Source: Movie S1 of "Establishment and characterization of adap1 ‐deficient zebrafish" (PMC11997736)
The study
The authors use CRISPR-Cas9 to make two zebrafish lines with frameshift mutations in adap1 (alleles uy70 and uy71), a gene encoding a protein with an ArfGAP domain and two PH domains. They examine morphology, neural gene expression, early motor activity and adult behaviour.

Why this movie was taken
It is the wild-type reference for the test of early spontaneous motor activity; matching movies were taken of the two homozygous mutants. It shows one embryo at about 19 hours post-fertilization (hpf), with no touch stimulus described for this test. Imaging is label-free, in greyscale, on a stereomicroscope; the methods describe a high-speed camera for this analysis. Single panel, no fluorescent marker. No clock or scale bar is visible in the frames supplied, and the frame interval is not stated; many of the 301 frames are repeats (about 193 are distinct). The file was identified from its caption; the genotype cannot be checked from the image.

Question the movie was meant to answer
Does a wild-type embryo at this stage move without stimulation, and if so, in what way and how often?

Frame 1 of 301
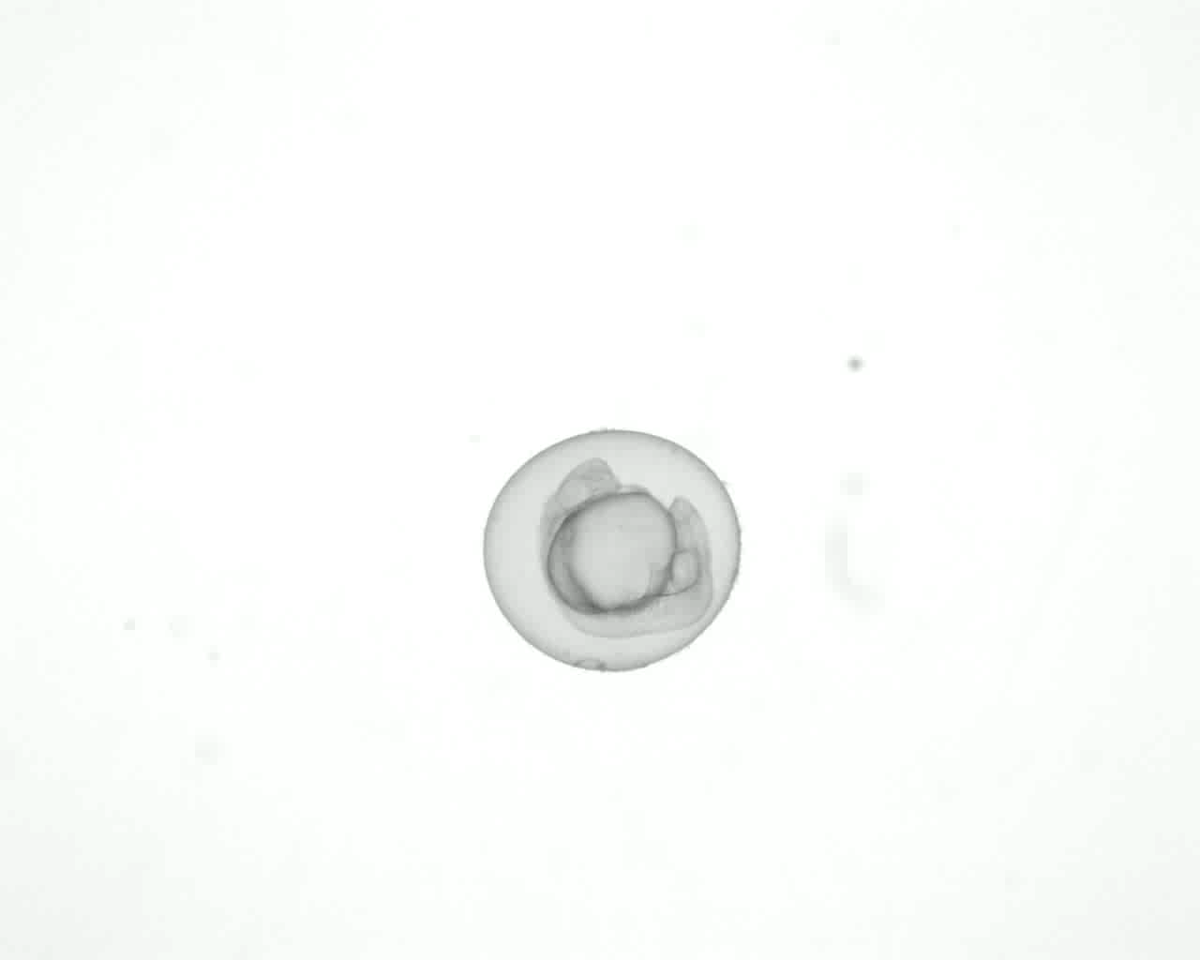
This is a zebrafish embryo building its first motor behaviour inside its chorion, the clear shell that encloses it in fluid. The trunk wraps around a large yolk, which feeds it. The broad head, with the outline of the developing eye, lies at one end, and the tail has lifted free at the other, curving around a small lobe that is probably the yolk extension. That shape fits the stated 19 hpf.

In other studies, spontaneous coiling starts at about 17 hpf and peaks near 19 hpf, with side-to-side contractions of the trunk and tail. A few spinal interneurons and primary motor neurons, coupled by gap junctions, depolarize rhythmically. Motor neurons then release acetylcholine onto the somite muscle, bending one side at a time. The spinal cord can do this without the brain or touch.

The experiment asks whether this young circuit runs normally without Adap1, whose mammalian counterpart is enriched in neurons and regulates Arf6 and dendrite growth. This wild-type embryo sets the baseline.

In this frame the tail rests in its curve beside the yolk, with open fluid around the body that gives it room to move. A single frame cannot separate rest from a held contraction, so activity remains to be shown.

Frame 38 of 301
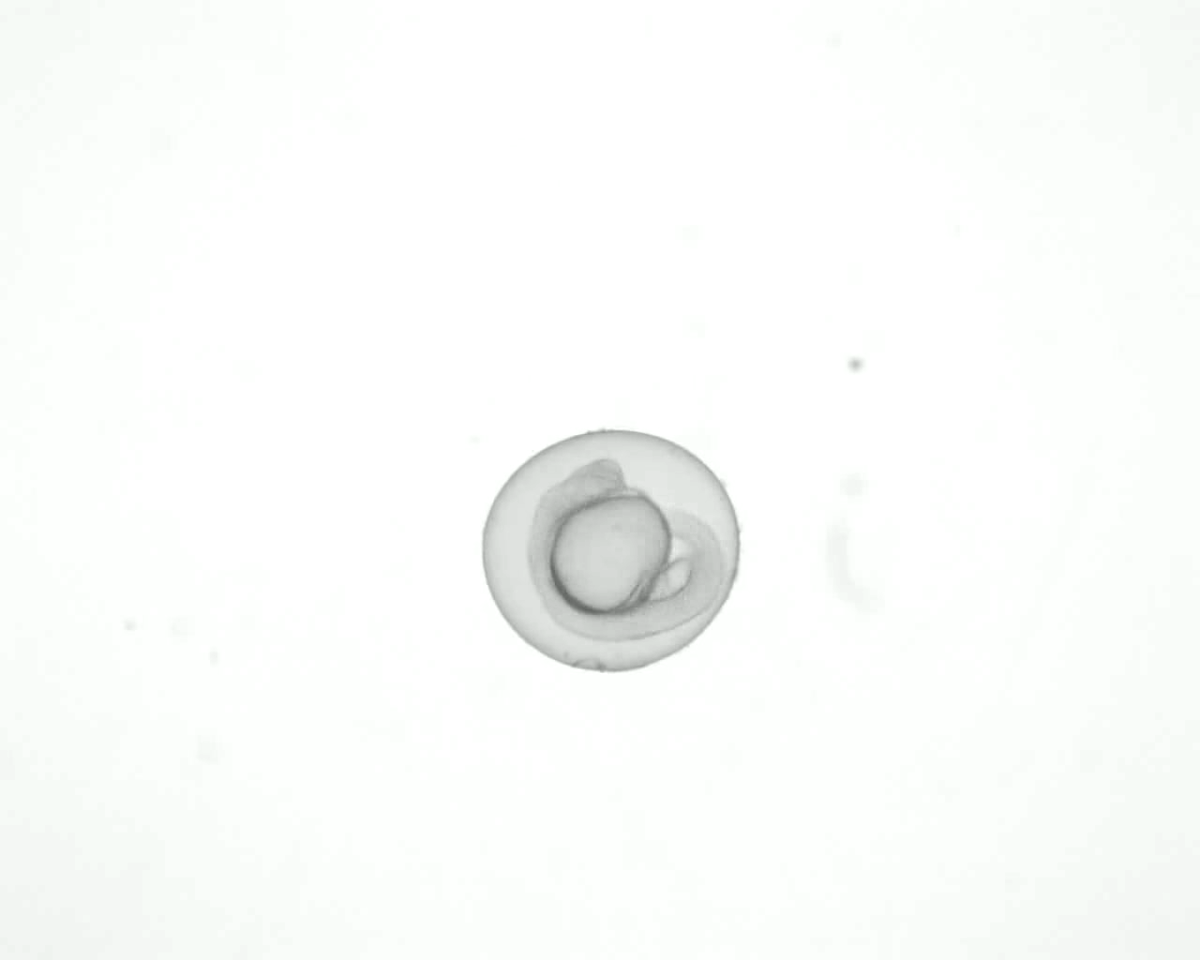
The embryo stays nearly quiet at first and then swings strongly on its own, as expected if its spinal circuit is between bursts and then fires. Up to frame 32 the whole egg rocks gently, chorion and embryo together, about once every 11 to 12 frames, so the small early shift of the body is mostly this passive rocking. Inside the chorion the head turns slightly by frame 13, and the tail eases a little off the yolk by frame 32. By frame 38 the tail has swung outward toward the chorion, opening a gap beside the yolk, while the trunk has rolled to show a broader flank. This swing is far larger than the rocking, so the embryo is moving inside its shell, and no touch is visible. Residual fluid motion could explain the rocking, so an earlier disturbance of the dish cannot be excluded.

The slow early easing may be muscle still losing tension from a contraction before the movie, and the large swing probably comes from many somites on one side shortening together. The yolk makes no force of its own, so its shift and rounder outline are probably passive, as the trunk turns around it. Because the bend is partly out of the plane, its side cannot be read, nor can frame 38 alone show whether the contraction is still building.

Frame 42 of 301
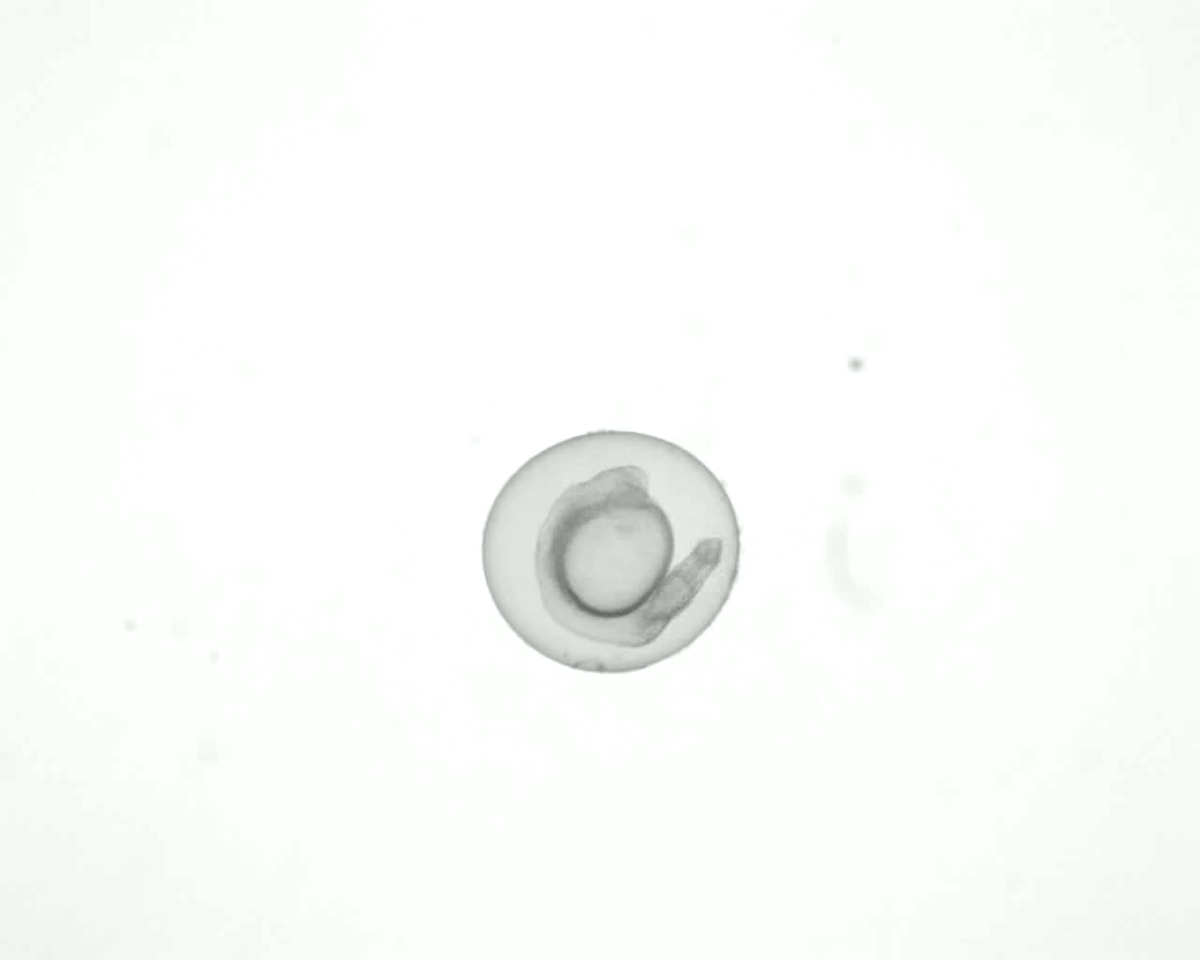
The embryo drives its trunk and tail into a full coil, so frame 38 caught a contraction that was still building. The tail keeps its broad arc through frame 39, narrows in frame 40, and by frame 41 has become a short, dense band with a sharp bend where it leaves the yolk. It changes little by frame 42, probably near the peak. Its loss of breadth and darker look fit a tail bent sideways toward or away from the viewer, seen more edge-on through thicker tissue, rather than a real change in size.

Probably motor neurons along one side of the cord fire nearly together, and their somite muscles shorten as a unit. The head and yolk shift and roll as the tail bends, the expected counter-movement of a body floating freely in fluid. The pale lobe stays with the bending trunk, which supports its being yolk extension rather than an empty gap.

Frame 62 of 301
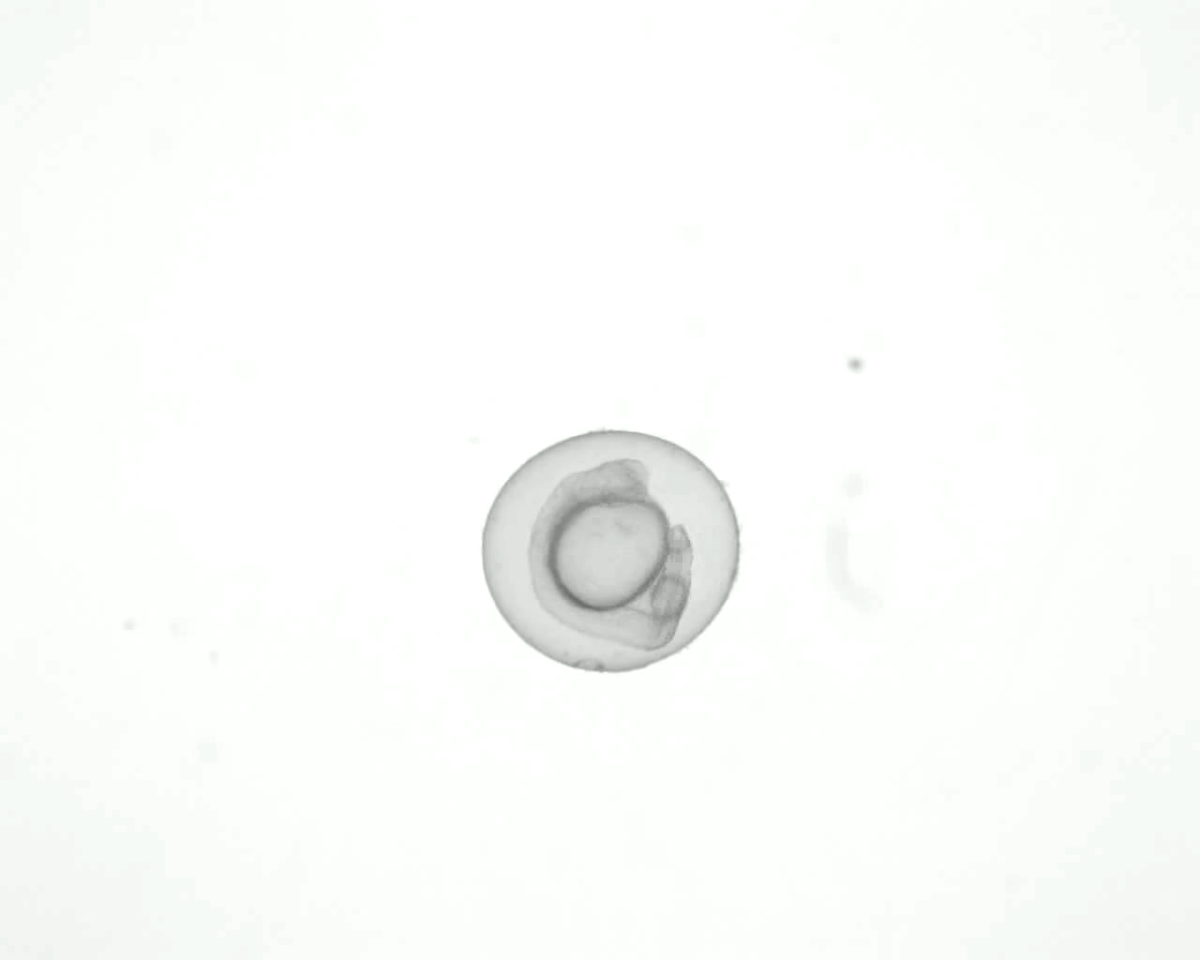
The embryo has passed the fast phase of its coil and unwinds slowly, probably as the motor neuron burst ends and the somite muscle gives up its tension. The tail took only a few frames to fold, but from frame 42 to 59 it swings gradually from pointing at the chorion to lying along the yolk. Relaxing muscle could produce this drift, with the stiff notochord and stretched tissues supplying the recoil. A weak, sustained contraction could look similar, since the tail is still narrow and overlapped rather than back in its broad resting arc.

Between frames 59 and 62 the body changes faster: the yolk shifts away from the tail bend, the pale trunk between them widens, and the tail tip draws in beside the yolk. This may be a quicker end to the relaxation or the start of a new contraction, perhaps on the opposite side. Alternation is known at this stage, but the roll hides which side is active here.

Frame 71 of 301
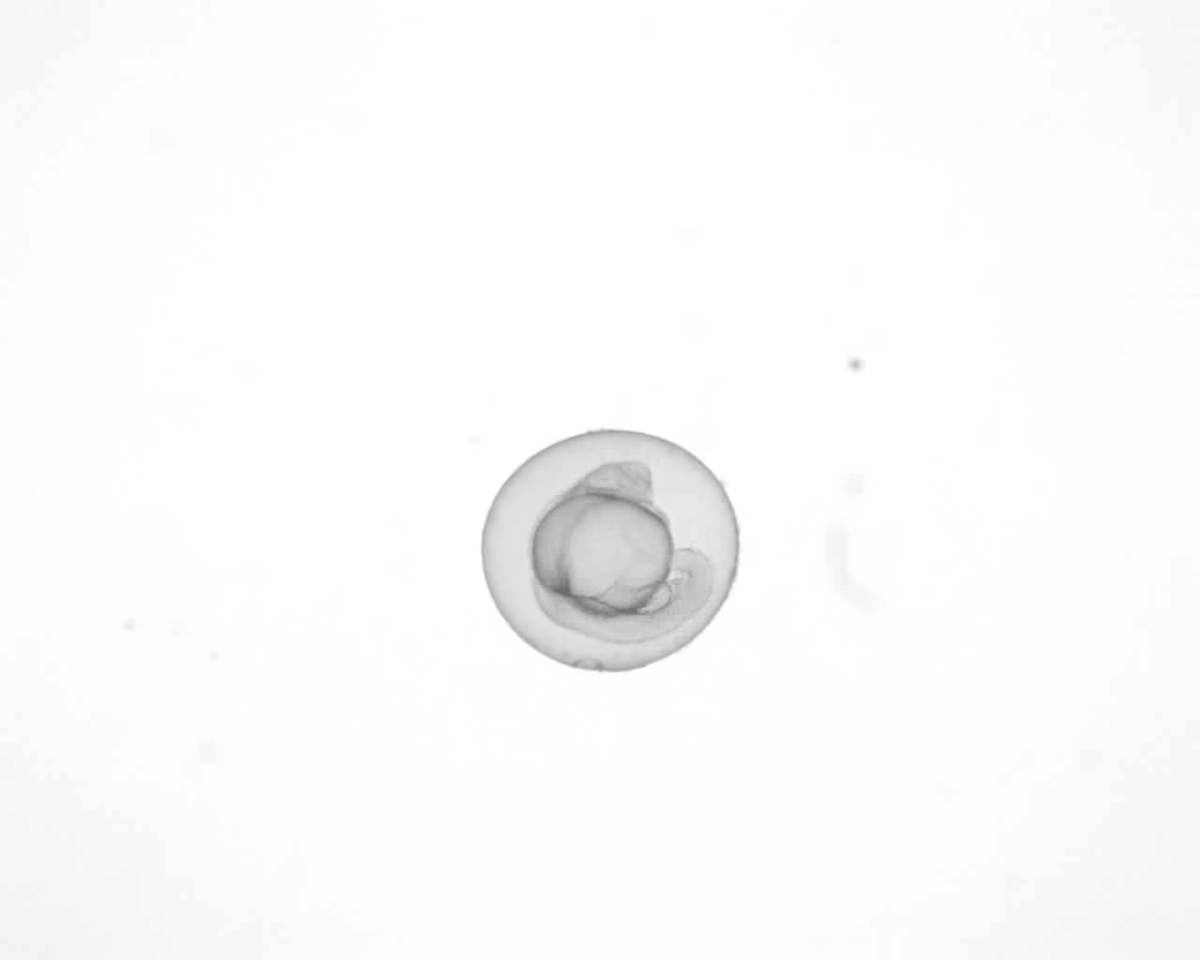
The embryo reopens its tail fold and carries on into a new trunk bend, which favours a second contraction over simple relaxation. By frame 65 the tail has changed from a dense, folded band to a broad arc around the yolk extension, and by frame 67 its flank faces the viewer again. The movement does not stop there. From frame 67 to 71 the mid-trunk slips from the yolk's outer rim, probably passing behind or in front of it as the dark band now crossing the yolk, while the tail curls tighter.

Recoil of the notochord and stretched tissues could reopen the fold, but it would not easily drive this further bend, and the pace is faster than the drift before frame 59. Probably motor neurons on the opposite side of the cord have fired, giving the alternation known at this age. Whole-body roll inside the chorion could mimic part of the change, so the active side remains unproven.

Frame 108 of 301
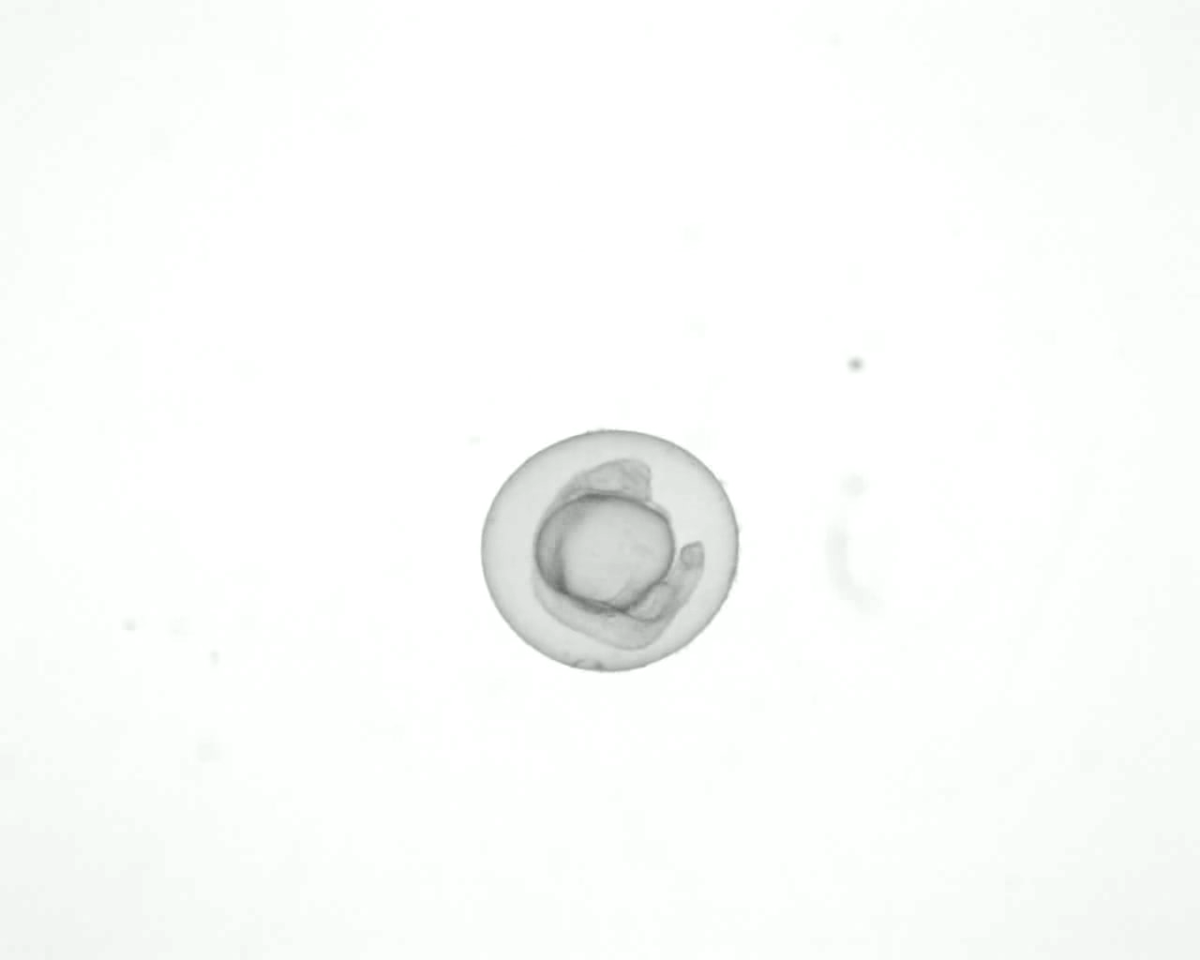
The embryo completes its second bend quickly and then lets go of it slowly, repeating the fast-then-slow course of the first coil. Between frames 71 and 77 the broad tail arc narrows to a slim band pointing along the yolk, so the contraction was still building at frame 71. From then to frame 108 the trunk changes little, and the dark band across the yolk softens and shifts toward the rim, as if the mid-trunk were easing back out. Probably the motor neurons have stopped firing and muscle tension is decaying, although weak residual contraction could also hold this posture.

The tail tip does not simply relax. It lies against the yolk by frame 89, then between frames 93 and 96 flicks away from it, turns blunt and darker, and stays so. The head, yolk and main trunk hardly move during this flick, which argues against passive roll of the whole body and favours a small contraction of the most caudal somites, though slipping free from the yolk is possible. The two strong swings so far came about 26 frames apart, and this flick comes about 29 frames after the second, roughly when a third was due. It may therefore be a weak beat that recruited little muscle. No further full coil appears.

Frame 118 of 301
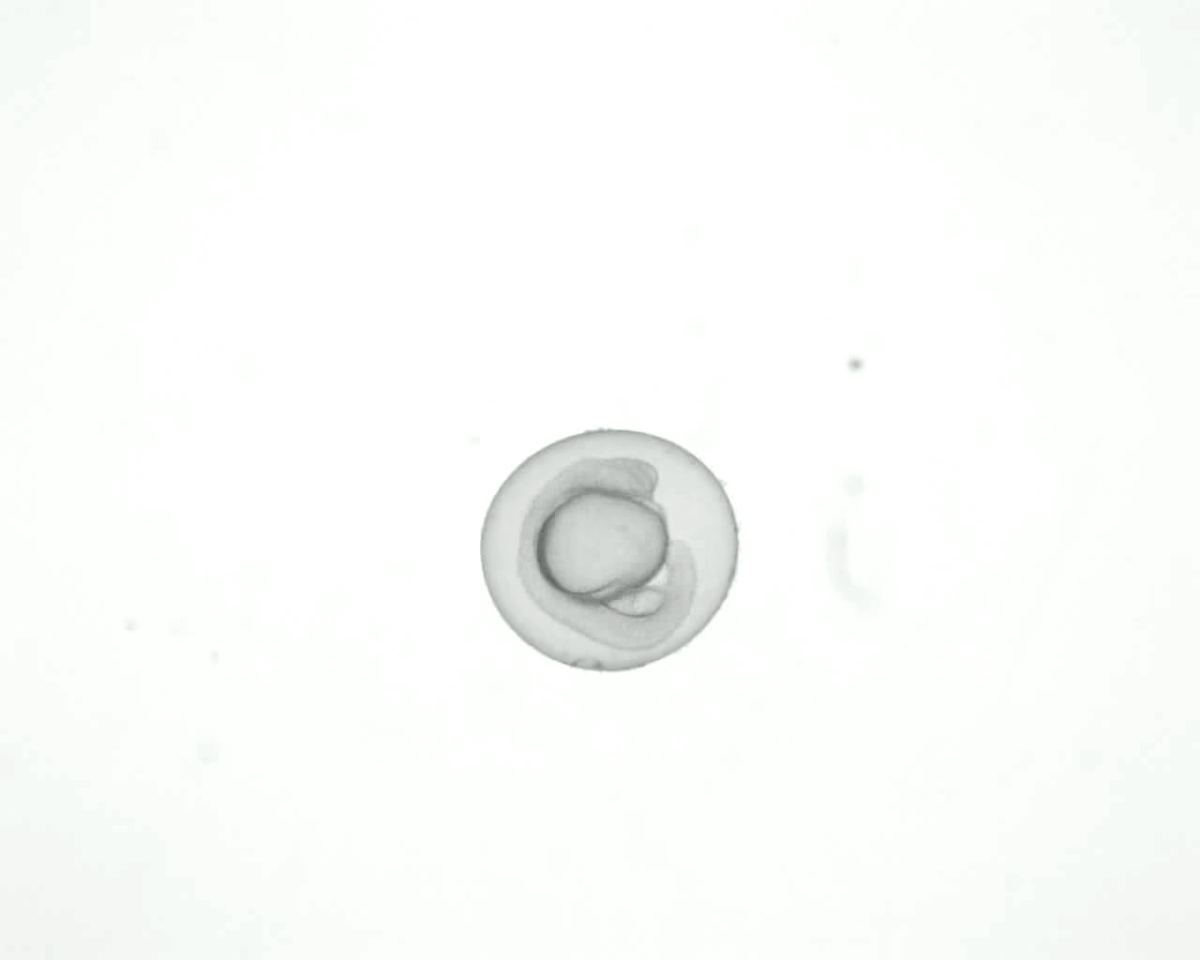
The embryo breaks out of its held bend and swings back through its open posture, probably because a new burst is pulling the trunk the other way. Up to frame 113 it changes only slowly, as the tail tip edges toward the yolk. By frame 115 the tail is opening, and by frame 118 it forms a broad arc around the yolk extension. The dark band has moved off the yolk to its edge, and the trunk now runs unbroken from head to tail along the outer rim.

This speed, after such a long hold, is hard to explain by decaying muscle tension alone. Probably motor neurons opposite the previously active side have fired, although a sudden elastic release of a trunk caught against the yolk could look similar. Frame 118 cannot show whether the body will stop here or bend further.

The blunt, dark tail tip disappears as the flank turns to face the viewer. This would happen whether the tip had been twisted passively or bent by a small caudal contraction, so it does not decide between them.

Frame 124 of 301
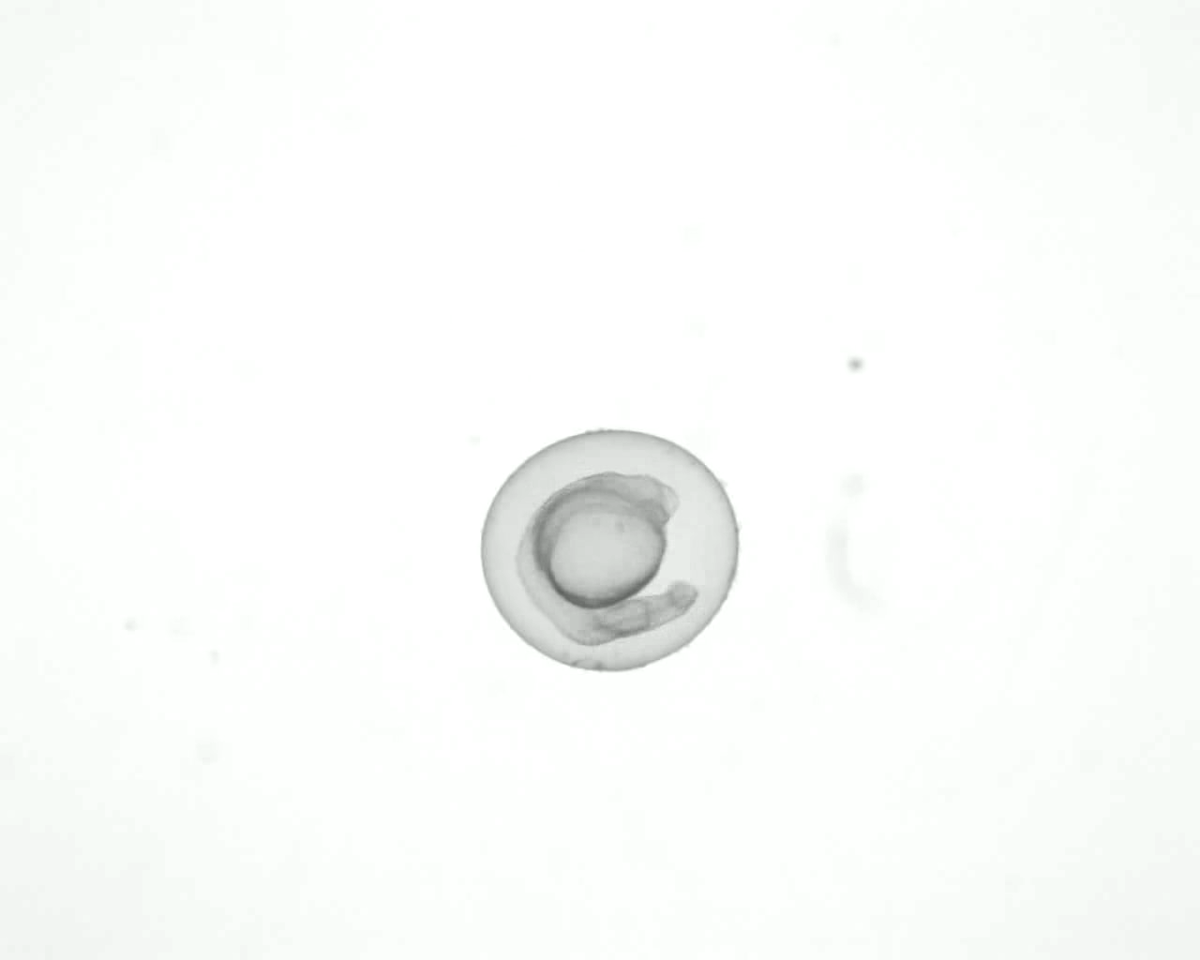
The embryo does not stop at its open posture but carries on into a third strong bend, which favours a new muscle contraction over the elastic release considered at frame 118. Recoil could bring the trunk back toward rest, but it would hardly fold the tail this far beyond it. The tail keeps its broad arc through frame 121, narrows at frame 122, and by frame 124 is a dense, overlapped band pointing toward the chorion, with a blunt tip probably seen nearly end-on.

This shape resembles the first coil and differs from the second bend, in which the trunk crossed the yolk. Probably the same side that drove the first coil is active again, giving an alternating sequence, although body roll still prevents naming the side. The head and anterior trunk turn over the yolk as the tail folds, probably as a passive counter-rotation, with some pull from anterior somites possible. Frame 124 cannot show whether the contraction has peaked.

